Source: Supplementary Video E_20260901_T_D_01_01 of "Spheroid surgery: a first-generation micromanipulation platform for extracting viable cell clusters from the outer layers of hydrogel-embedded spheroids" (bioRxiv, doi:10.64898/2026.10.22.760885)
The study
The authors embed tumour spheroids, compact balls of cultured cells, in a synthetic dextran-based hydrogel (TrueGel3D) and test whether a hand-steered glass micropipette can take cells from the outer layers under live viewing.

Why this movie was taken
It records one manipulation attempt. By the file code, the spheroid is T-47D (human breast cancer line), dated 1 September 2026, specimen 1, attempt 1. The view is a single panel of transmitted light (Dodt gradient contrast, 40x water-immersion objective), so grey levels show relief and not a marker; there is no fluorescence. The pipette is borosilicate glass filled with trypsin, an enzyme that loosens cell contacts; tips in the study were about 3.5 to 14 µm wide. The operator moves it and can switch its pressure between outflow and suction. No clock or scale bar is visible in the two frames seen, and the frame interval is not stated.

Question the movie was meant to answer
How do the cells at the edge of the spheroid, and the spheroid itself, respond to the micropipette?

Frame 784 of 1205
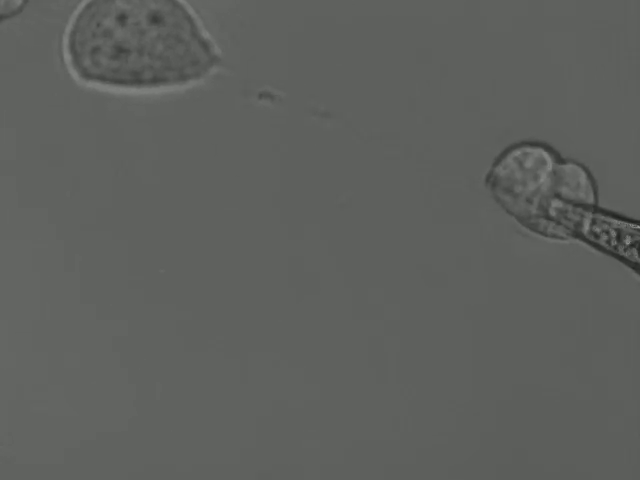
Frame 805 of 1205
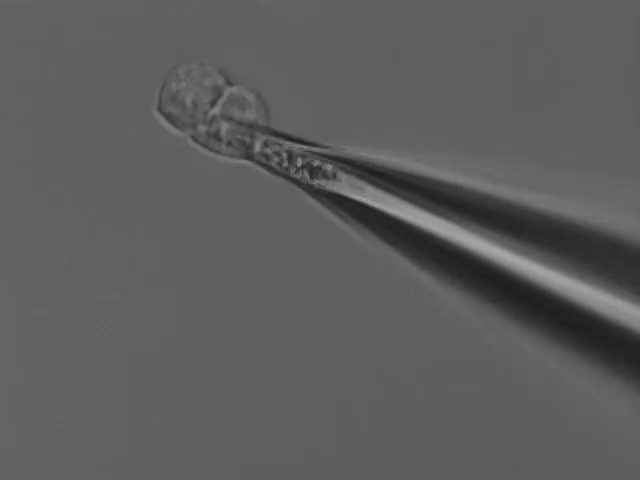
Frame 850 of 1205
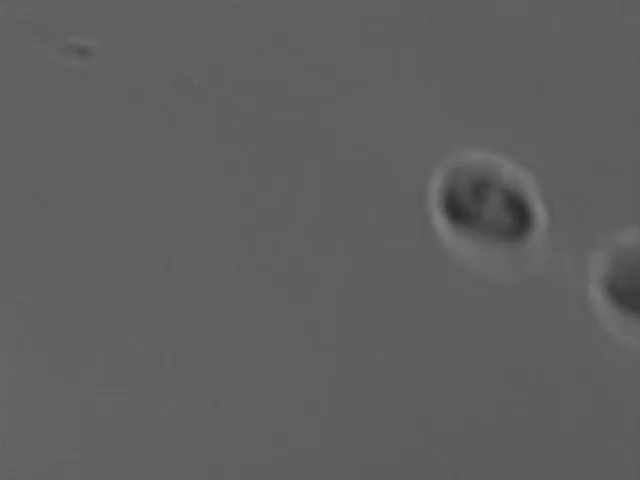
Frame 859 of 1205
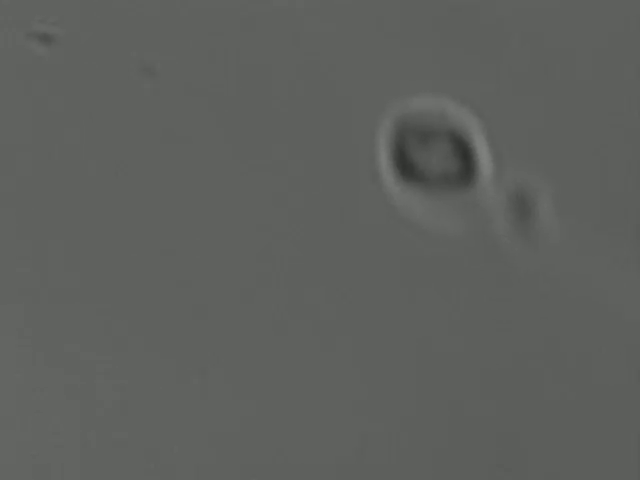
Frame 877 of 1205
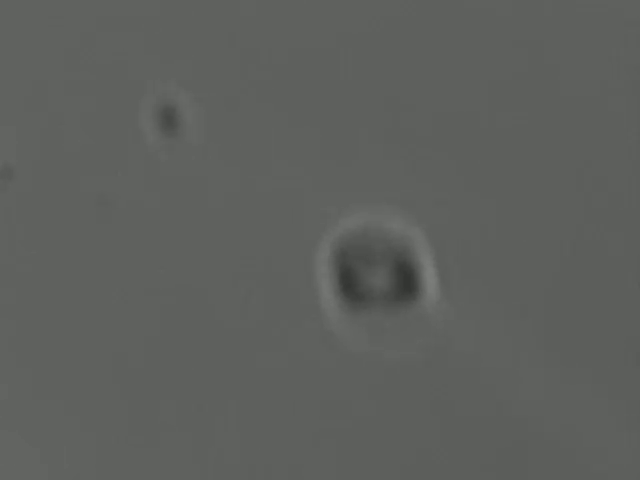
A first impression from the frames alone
A beaded strand joins separated T-47D cells, stretches severalfold, and recoils with a cell attached. Seen: after the junction between the pale cell and the tip-held cell opens, a faint thread with dark beads spans the gap and lengthens as the pipette withdraws. The point-to-cell distance later falls by about 40% between 910 and about 953, without a matching change in cell size, and the beads are still there at 1192. Established: broken cell contacts can leave membrane tethers, and secreted matrix or DNA from damaged cells can form extensible strands. Inference: the link bears load and is partly elastic. It persists despite probable trypsin exposure, which would be easier to explain if protein is not its only load-bearing component (membrane, DNA or glycan), although the enzyme dose here is unknown. Such a strand would work against single-cell harvest by pulling the cell off the tip.

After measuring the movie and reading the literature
Stretched beaded strand shortens after tumour cells are released
In one video, a thin beaded strand left between two breast cancer cells pulled from a gel-embedded tumour ball stretched to over 100 micrometres and later shortened by about 40%, around the time the pipette let go, although the video cannot show whether the strand or the surrounding gel pulled the cell back.

Three tests that would settle the cause cannot be run on this footage: the gel has no markers, the strand is out of view when it shortens, and nothing is labelled or cut. What follows rests on one strand and one event.

As the pipette draws a small chain of T-47D cells away from the spheroid, the contact between a large pale cell (T) and its neighbour (A) opens at frames 742-748. T becomes pointed, and a thin line spans the gap by 754, with two beads clear on it by 784. Point-to-cell distance rises from 74 µm at 784 to about 115 µm at 910-913 (scale). During the pull A comes off the tip-held cell B (844-853) and stays behind.

Between 916 and 952-955 the T-A distance falls by 39%, to about 70 µm, and then holds to 1066. Bead-to-cell and bead-to-bead gaps fall by a third to a half, so the beads belong to the linked structure and are not free debris. Tilt does not explain it: at 913 and at 1003-1066 A is in focus and T similarly defocused, yet the distances are 511 and about 310 px. The observation is confirmed.

The cause is not. For a loaded strand: the pointed T cell, and A lagging when B was pulled on. Against it: the point persists after shortening; the beads and A are no longer in line; and bead spacing changes unevenly, rising on one side of b1 and falling on the other after T-A is flat. The gel is itself elastic and outflow at release is possible. I put strand tension as a material contributor at 45%, no better than gel recoil. Survival of the strand says little about its make-up, since the authors expect serum to inhibit trypsin quickly. That the strand pulls cells off the tip was not seen.

Strands appear in 2 of 5 other movies opened, both T-47D. Shortening was measured in 0 of 5.

In the text and figures examined (Figs 1 and 3 opened, Figs 2 and 4 by caption, Supplementary Note 1), the paper does not describe the strand. It does describe chains from which single cells separate, and clusters that drift back along the capillary tunnel. Tethers between separating cells and beaded nanotubes are familiar from search results, but I opened none of those papers. This is a well-seen new case of a known kind, useful mainly as a warning that 'separated' cells may still be linked.

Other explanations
These overlap, so the figures do not sum to 100%.
1. Gel recoil carrying passive cells and strand. For: TrueGel3D is an embedding gel; all gaps shorten together; the paper says released clusters sometimes drift back along the capillary tunnel. Against: the pointed T cell suggests a line load. About 40-45% as main cause; not excluded, and not less likely than strand tension.
2. Outflow from the pipette pushing A back. For: the protocol releases cells with positive pressure; a small particle passes A towards the spheroid at 856-877; a HeLa cell goes back towards its cluster just after it leaves the tip. Against: b1-A changes little while that particle passes (396 at 865, 384 at 883). About 15-20% as main cause.
3. Tilt or depth change. Against: similar defocus with 511 versus 310 px, and T, beads and A all near the focal plane at 961-988. Under 3%.
4. Stage motion, or a free row of debris. Against: within-frame distances; beads move with the cells. Under 3%.
5. Strand of DNA or secreted matrix rather than membrane: unlabelled, about 25%. The trypsin argument does not help: the paper expects serum to inhibit trypsin quickly, and a membrane tether need not be cut by it.
6. A swapped for another cell between 916 and 949. Against: the A-B-particle arrangement is the same at 922-940 and 1075-1114, and 946-955 follows A back to T and the beads. Under 5%.

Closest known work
The only paper opened is the source preprint; it reports chains of cells and drift of clusters back along the capillary tunnel, and what it leaves is the strand itself and its stretch and shortening. No independent paper was opened; the following were seen only as titles and abstract openings, so the novelty call is provisional. PMC9551289 (not opened; mechanics of tunnelling nanotubes in HEK cells by AFM and microfluidics): nearest in kind; differs, not a pipette pull from a spheroid in gel. PMC13237313 (not opened; review, nanotubes form by protrusion or cell dislodgement). PMC5862898 (not opened; 4T1 mammary carcinoma cells interconnected by thin membrane tethers): spontaneous migration. PMC7018976 (not opened; beaded membrane nanotubes, theory). PMC8230032 (not opened; neutrophil tethers, also drawn by micropipette, about 20 µm). Searches found no paper on strands in pipette harvest from spheroids.

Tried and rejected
Automatic segmentation by local gradient merged touching cells and pipette, so distances use seeded points with local bead refinement. Rim width as a depth test argues against tilt. Run-averaging to see whether the strand goes slack: the part near A is too faint to tell. Finding the moment of recoil at 919-946 failed because the view had moved. 'Pulls the cell off the tip' was rejected as stated: B, not A, was on the tip late in the pull, A came off B at 844-853, and the attempt was logged as an evaluated doublet, E+. The inference from trypsin survival to DNA or glycan was rejected. A claim of uniform elastic recoil was dropped because bead spacing changes unevenly.

